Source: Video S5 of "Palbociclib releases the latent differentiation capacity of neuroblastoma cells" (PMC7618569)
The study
The authors treat human neuroblastoma cell lines with palbociclib (PB), an inhibitor of the cell-cycle kinases CDK4/6, alone or with all-trans retinoic acid (RA), a drug already used in neuroblastoma maintenance therapy. They examine proliferation, cell form, gene expression and chromatin.

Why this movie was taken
It compares the single drugs and the combination in IMR-32, an adrenergic-type, MYCN-amplified line. Four fields are shown: DMSO vehicle control (top left), PB (top right), RA (bottom left) and PB+RA (bottom right). The standard doses in the study are 1 µM PB and 10 µM RA. Images are greyscale, transmitted-light views from an Incucyte live-cell system, with no fluorescent marker. The methods state imaging every 6 h over 5 days of treatment, with the videos image-stabilised; the printed clock runs from 0 d 0 h to 4 d 18 h. Each panel has a scale bar at bottom left; its value is hard to read.

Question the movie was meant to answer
How do cell number, shape, arrangement and survival compare over time among the four treatments?

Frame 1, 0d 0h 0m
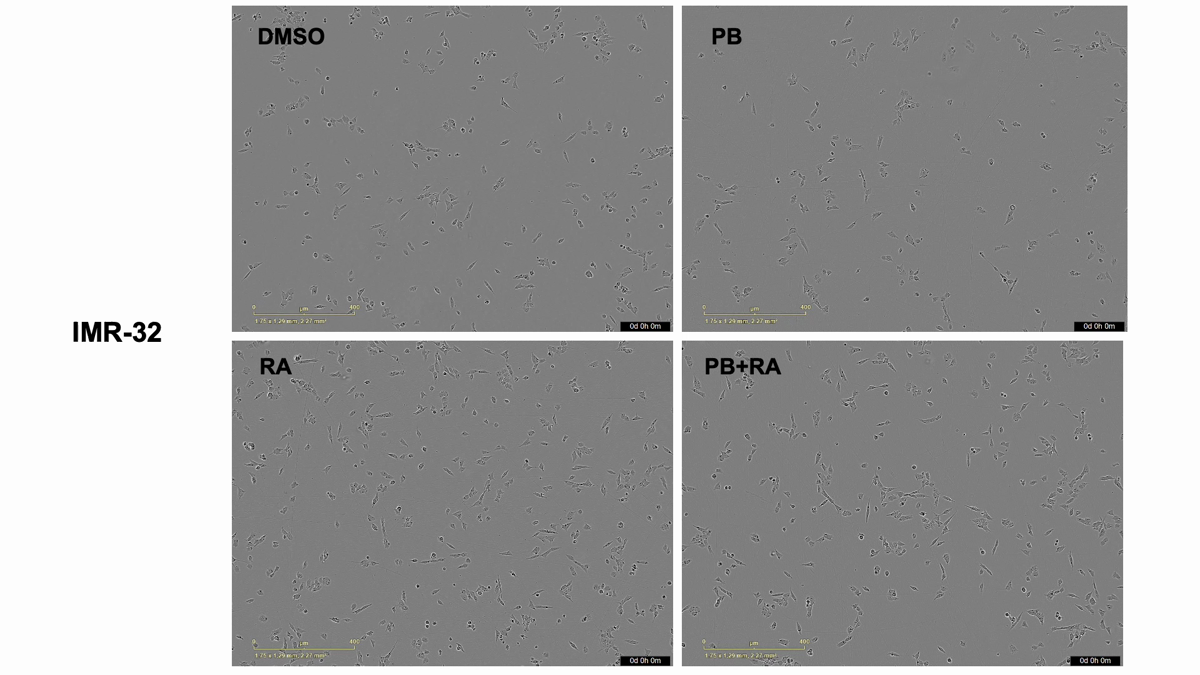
IMR-32 cells are malignant relatives of sympathetic neuron precursors, caught between dividing and maturing. Amplified MYCN helps keep them cycling, while CDK4/6 with cyclin D phosphorylates RB, releasing E2F to switch on the genes for S phase. Palbociclib blocks that kinase step and should hold cells with functional RB in G1. Retinoic acid acts elsewhere: it binds RAR/RXR receptors on DNA and shifts transcription, in many neuroblastoma lines lowering MYCN and promoting neurite growth. The experiment asks whether stopping the cycle and pushing differentiation together does more than either alone.

At time zero the four populations share one undifferentiated state. The cells have attached as singles and small loose clusters, with wide bare substrate between them, so there is room to divide, migrate or extend processes. Most are short spindles or small polygons; the close-up of the RA field shows some tapered ends and elongated cells, but no evident neurite network. Scattered compact, round cells could be mitotic, loosely attached or dying; without a marker, one frame cannot tell. No drug effect is apparent yet. The RA and PB+RA fields begin visibly more populated than DMSO and especially PB, so growth must be judged against each field's own start.

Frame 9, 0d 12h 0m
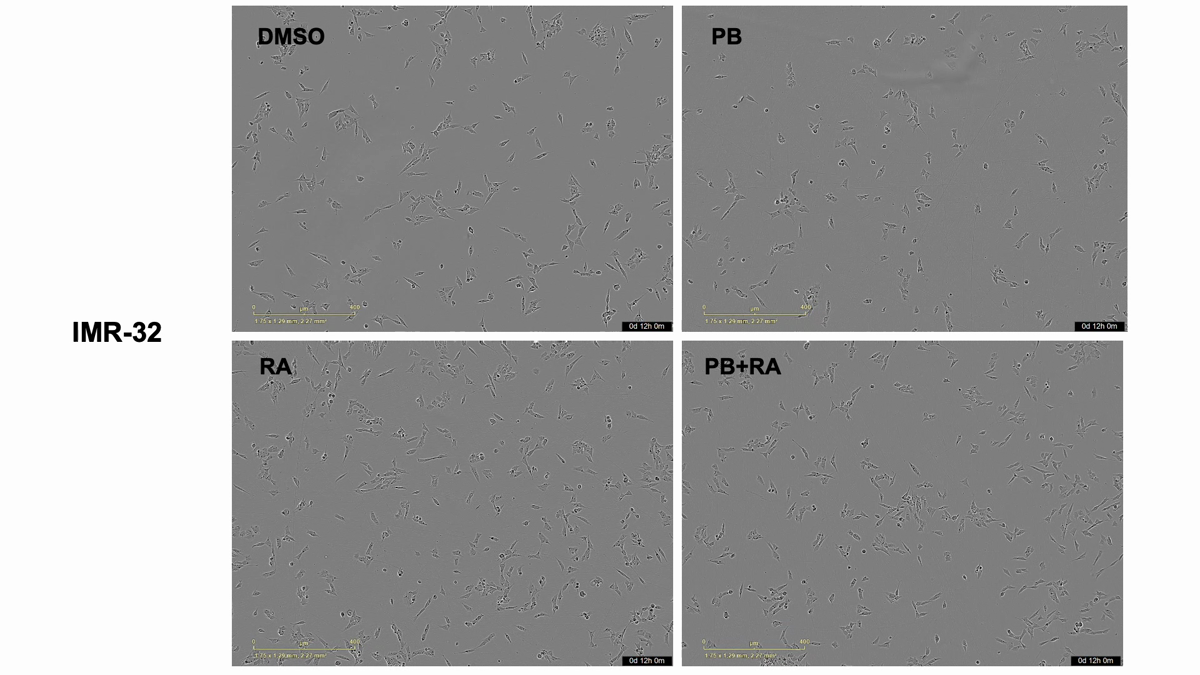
The cells are finishing their attachment and starting to crawl, and the drugs have not yet separated the populations. Within the first 6 h, many small, compact DMSO cells flatten and stretch into longer spindles and angular shapes with pointed ends. By 12 h they have changed position and neighbours, some touching in short chains or loose clusters. Actin-driven protrusion and new adhesions to the substrate probably power this.

RA cells elongate in much the same way, so this early lengthening cannot be credited to retinoid-driven differentiation. PB and PB+RA cells also remain spread and scattered, without evident mass death.

Similar density across treatments is no evidence against CDK4/6 blockade: cells already past the G1 restriction point can still finish S phase and divide, and 12 h is probably less than one cycle. Retinoid-induced transcription may have begun, but rebuilding cell form usually takes days. A few rounded, paired cells in RA could be divisions, though 6 h sampling cannot confirm it.

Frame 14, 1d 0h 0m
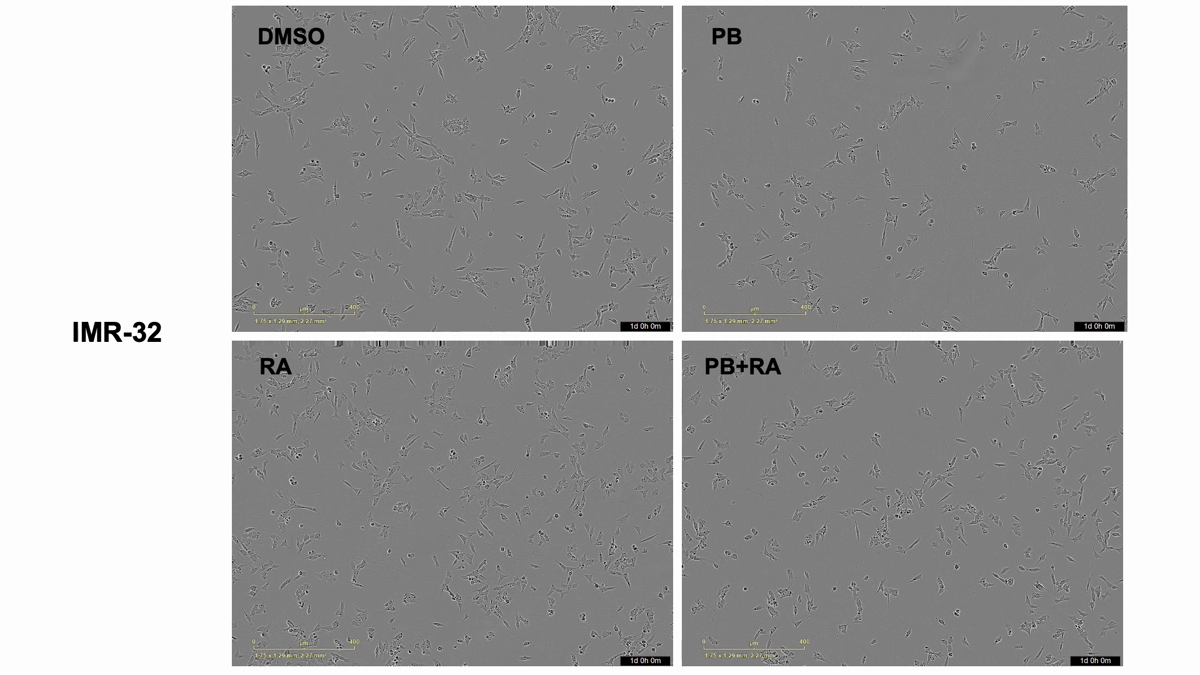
The cells are now organising into small groups, and the untreated population is starting to pull ahead. Between 12 and 24 h, DMSO cells that were mostly singles or loose neighbours gather into compact clusters and end-to-end chains, the longest spanning several cell lengths. Short chains and clusters also appear in PB, RA and PB+RA, so this arrangement belongs to IMR-32 rather than to a treatment. Crawling cells probably stick on contact through adhesion molecules such as N-cadherin or NCAM, and daughters of recent divisions may stay together; 6 h sampling cannot separate the two.

DMSO cells extend the substrate they cover by nearly a third over these 12 h (about 16 to 21% of the field), against roughly a seventh in PB and a tenth in RA and PB+RA. That small lead fits the first divisions missing under treatment: in other work 1 µM palbociclib for 24 h already raised the G1 fraction of neuroblastoma cells [PMC4518532]. Uneven spreading could give part of it.

Some of the longest outlines are in DMSO, and RA cells remain short spindles and polygons without an evident neurite network, so length alone is still no sign of differentiation. Scattered round cells persist everywhere, without a wave of death.

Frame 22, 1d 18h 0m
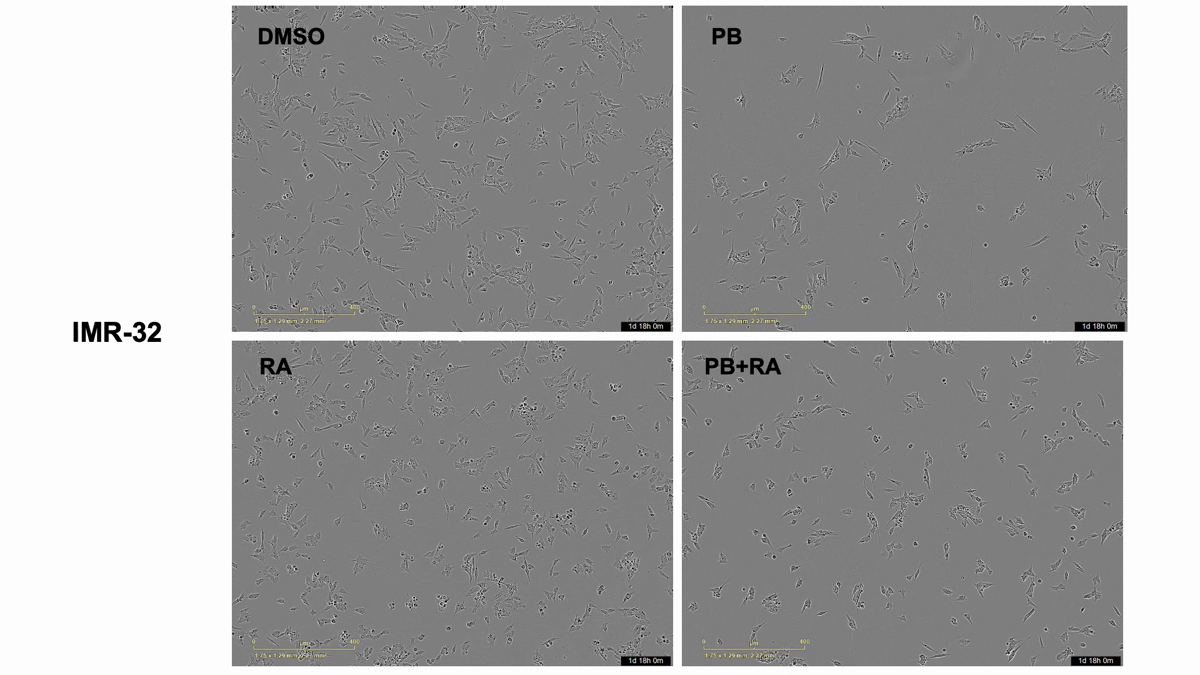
Proliferation is now clearly separating the treatments. DMSO cells fill more of the bare substrate than they did at 24 h (about 21 to 30% of the field), adding new spindles and merging into broader loose patches, as expected of a cycling MYCN-amplified population. PB cells show no gain at all: they still cover only about 12% and gather into a few small groups with wide gaps between them. This is consistent with palbociclib holding RB active and cells in G1; IMR-32 was among the more sensitive lines in earlier work [PMC4518532]. Cell movement in and out of the field adds uncertainty.

PB+RA cells do not hold steady but draw in, from about 20 to 18% of the field, as they form discrete, compact clusters. Compaction alone could do this, as could loss of cells. RA cells increase slowly, remain mostly short, and sit more often as small round cells in tight clumps. These could be dividing, weakly attached or dying cells; rounding alone cannot say which. Neither RA condition shows a clear neurite network, so the early divergence is in number and arrangement rather than evident neuronal form.

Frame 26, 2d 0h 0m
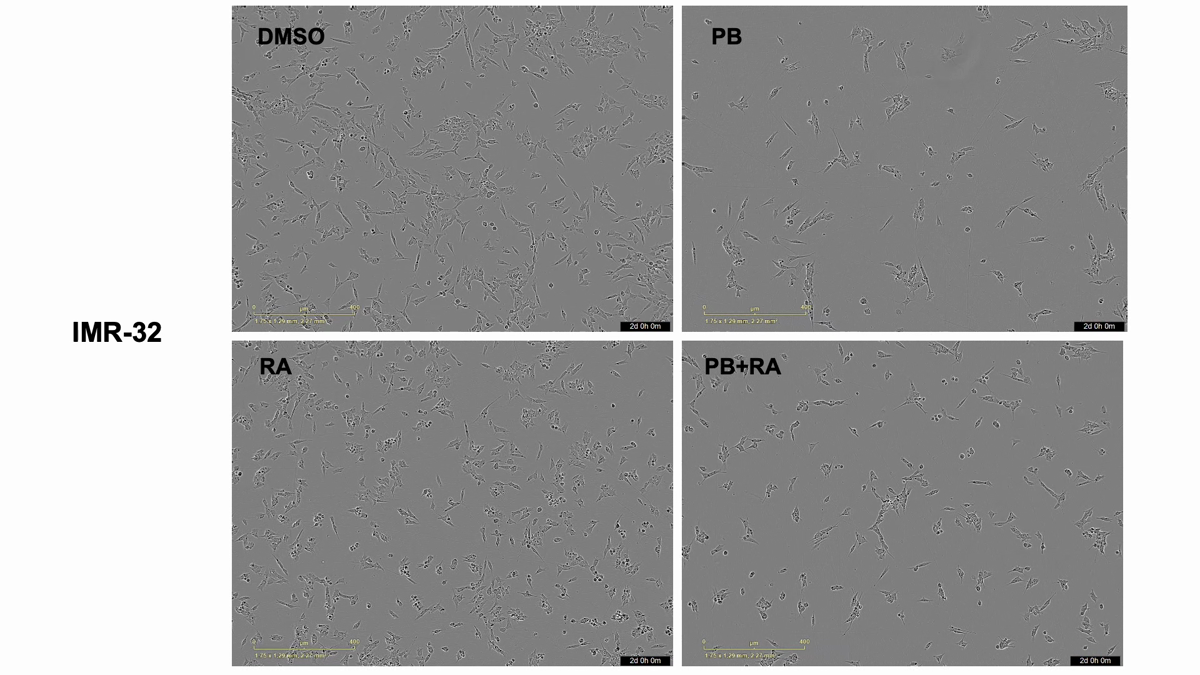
Movement and re-sorting continue over these 6 h, while the proliferation gap persists. DMSO cells keep adding long spindles between patches, so neighbouring groups now join into a loose, open mesh, consistent with continued cycling and crawling.

PB cells remain sparse, yet they are not inert: groups shift and stretch into chains, and one small cluster extends tapered arms outward. Palbociclib probably limits entry into S phase while leaving actin-driven motility and adhesion largely working. PB+RA cells likewise rearrange without gain, with a central group drawing out into a larger branched cluster among many small islands.

RA cells also spread over more substrate, about 26 to 32% of the field, so RA alone is still letting this population expand. Some tight round-cell clumps seen at 42 h are no longer recognisable in place, while other small ones appear, so rounding here need not be a one-way path to death, though I cannot follow individual cells across 6 h. One RA cell bears a long, thin process, but such isolated extensions are not yet a differentiated neurite network.

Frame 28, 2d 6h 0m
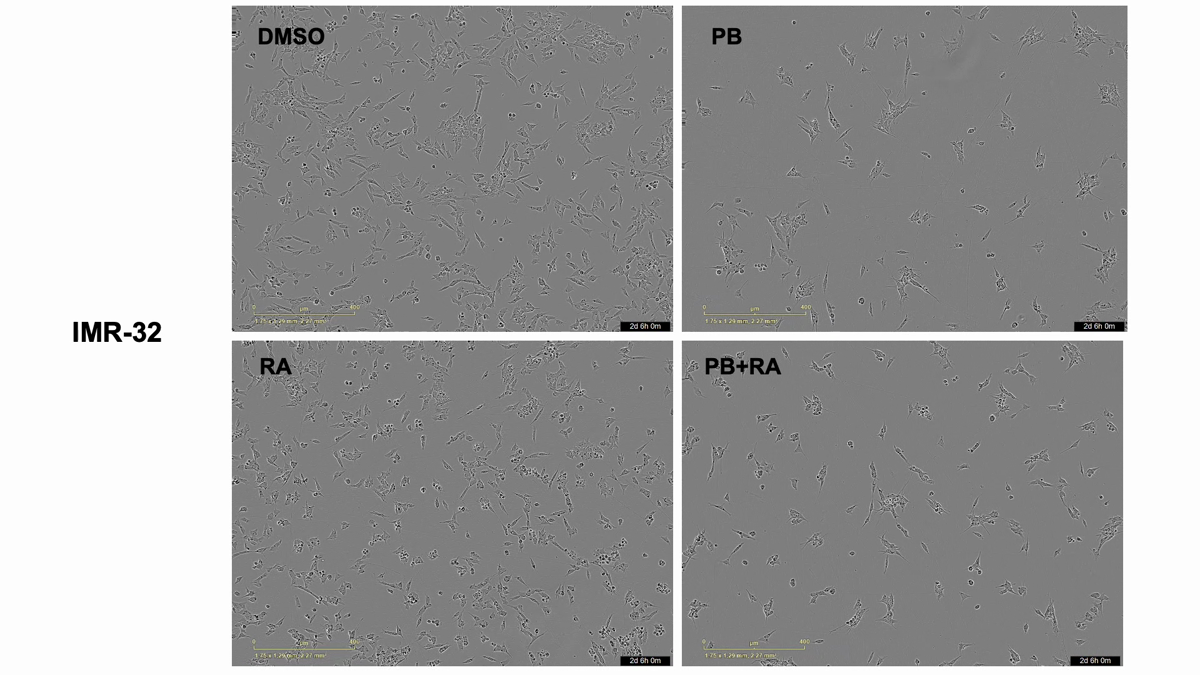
The cells remake their contacts quickly, so these 6 h show most groupings to be temporary. In PB+RA, the branched central group becomes a more compact core, with slender cells and short chains around it. This core and neighbouring islands now bear several fine, straight processes, the longest about 100 µm. They resemble early neurites, although trailing edges of moving cells could look alike. PB+RA cells meanwhile draw in further, to about 16% of the field from 20% at 24 h. PB cells break up a long chain near the lower edge and gather into a broader cluster nearby; their sparse population still moves and sends out tapered ends. Crawling forces are probably competing with cell-cell adhesion, and the CDK4/6 block leaves both working.

RA cells now line up in places into branching cords a few hundred micrometres long, one meeting at a clump of round cells. These cords look built largely of joined cell bodies, so they are not good evidence of neurites. RA cells have gained ground since 24 h, though proportionally less than DMSO, so RA alone slows growth without stopping it. DMSO cells stay the most crowded, their patches still re-forming, but 6 h is too short to show a large further rise.

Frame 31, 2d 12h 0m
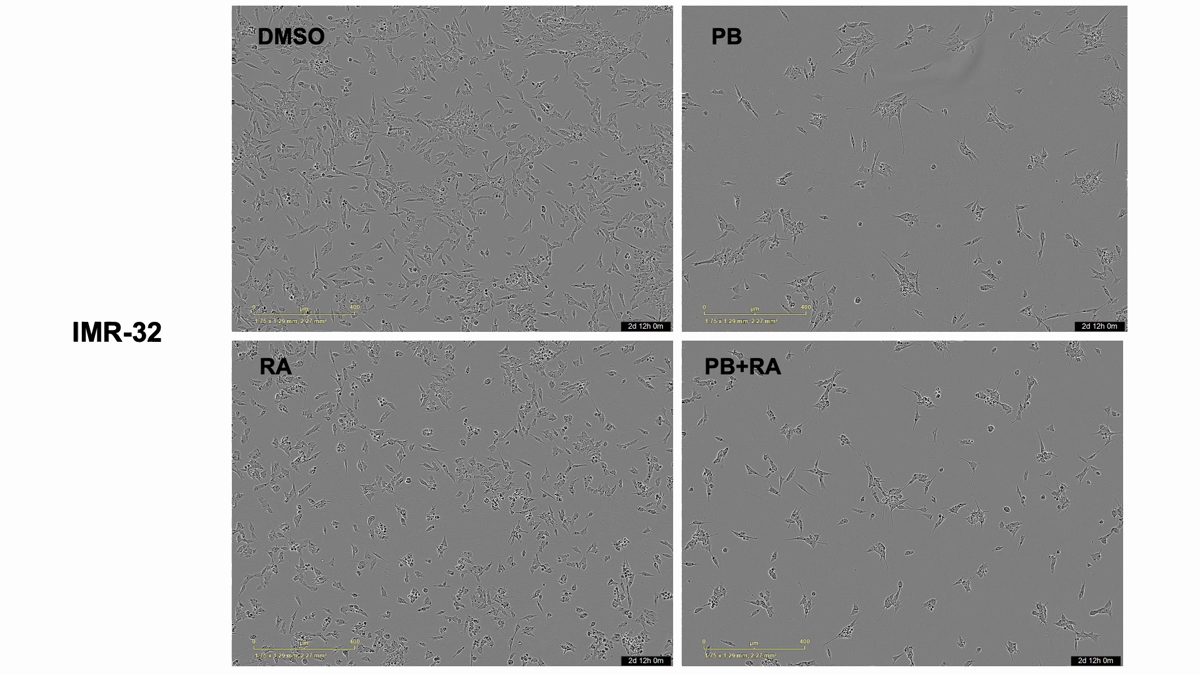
RA cells have taken apart the cords they formed 6 h ago. Where joined bodies ran into a round-cell clump, there are now separate spindles and small clusters, and new loose aggregates have gathered elsewhere. This supports reading those cords as temporary cell-cell contacts, since stable neurites would be expected to persist. From one RA clump, a fine, straight strand now reaches a neighbouring cell. It could be an early neurite, or a tether drawn out as two adherent cells crawled apart; one isolated strand cannot decide.

DMSO cells cover about half the field, up from some 39% 6 h ago, and thicken especially toward the lower edge, consistent with continued cycling plus some local gathering. PB cells draw a long cord out of their lower group, and one upper cluster sends out a thin process about 120 µm long. They add a little covered area for the first time in a day. The compact PB+RA core loosens into an arm-bearing strand, while it and several islands still bear fine, straight processes. Both palbociclib populations therefore move and hold together while remaining sparse, which fits growth arrest better than widespread killing; the recurring thin processes also allow early neuronal differentiation.

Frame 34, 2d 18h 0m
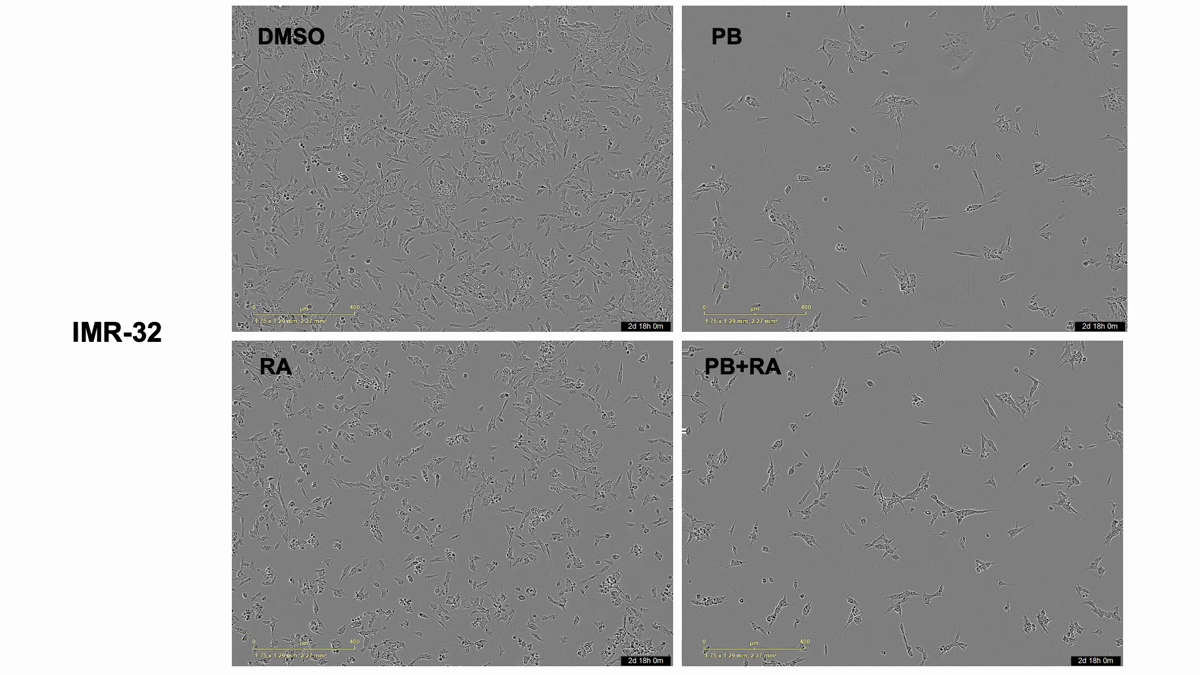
The four populations hold their course while their contacts keep turning over. DMSO cells continue to fill in: the lower patches thicken into broad, overlapping groups of spindles, consistent with unchecked cycling. RA cells remain numerous but leave more bare substrate, although they began denser than DMSO. RA alone is therefore slowing net growth without stopping it.

In RA, a thicker cord that includes cell bodies now spans roughly the gap bridged by the fine strand 6 h ago. That fits cells crawling along or pulling on a contact better than a stable neurite, though identities cannot be followed. Elsewhere, one rounded RA cell trails a straight process, and tight round clumps persist.

PB cells dissolve their lower cord, but one upper cluster keeps the long, thin extension it had 6 h ago, and its tip now meets cells below. An extension that lasts through two time points and makes contact is more neurite-like than a brief protrusion, though a tether remains possible. PB+RA cells draw their central group into a longer chain with a tapering arm, and their islands still carry fine processes. The two palbociclib populations now cover almost the same area, about 16% of the field, although PB+RA began with twice the cover of PB. Neither changes abruptly, so arrest without mass death still fits.

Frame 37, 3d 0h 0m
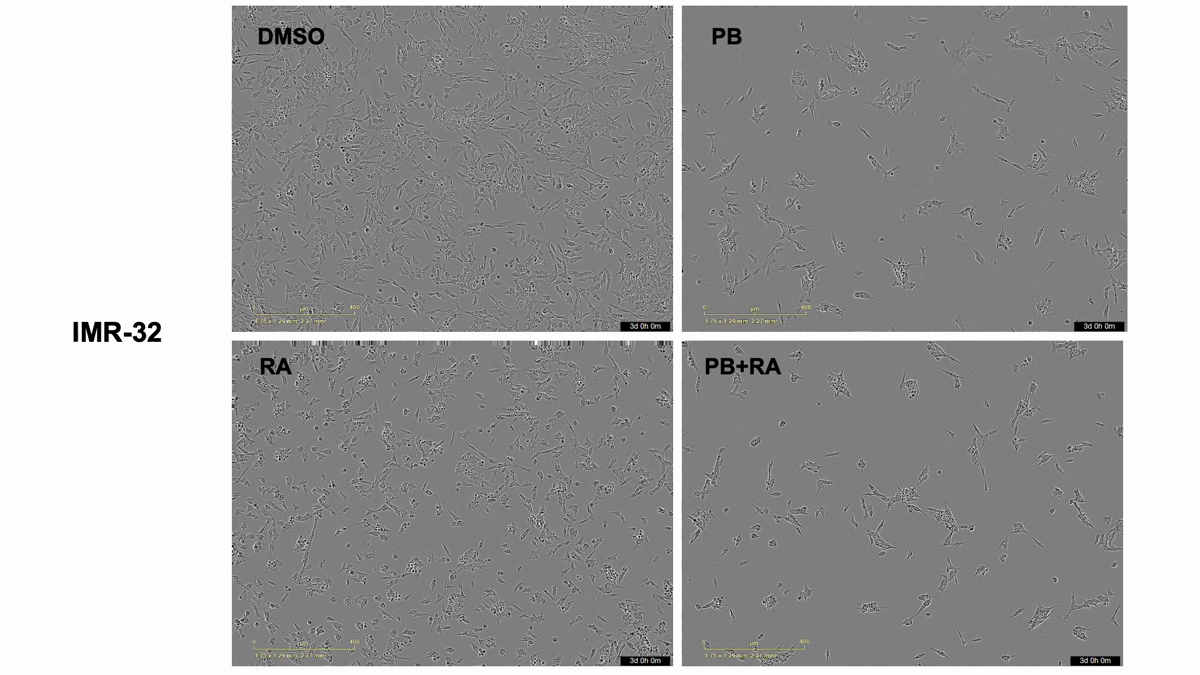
Continued cycling in DMSO is now turning into crowding. Spindles pack side by side and overlap in thickened patches, including near the right edge, and the open lanes between them narrow. Small round cells sit on or within several patches. They may be dividing or losing attachment as contacts tighten, but the remaining spindles argue against widespread death.

PB+RA cells reshape their central chain into a compact node with arms toward neighbouring groups, and many islands now bristle with fine, straight processes, several about 100 µm long. Processes this thin and radial look like early neurites, and other work found IMR-32 under the same two drugs for 10 days forming clusters linked by neurite networks [PMC12676116]. No neuronal marker tests that here, and the islands are not yet joined into a network.

In PB, the cluster that bore a long, thin extension now has a spiky, fanned outline without it, so single extensions can still retract or detach. A lower group spreads into a branched strand. PB cells now cover about 18% of the field against 16% 6 h ago, passing PB+RA for the first time, so the population is no longer at a standstill; added cells, spreading or immigration could each contribute.

RA cells keep regrouping into clumps and one long cord, leaving broad gaps, which supports slower net growth than DMSO.

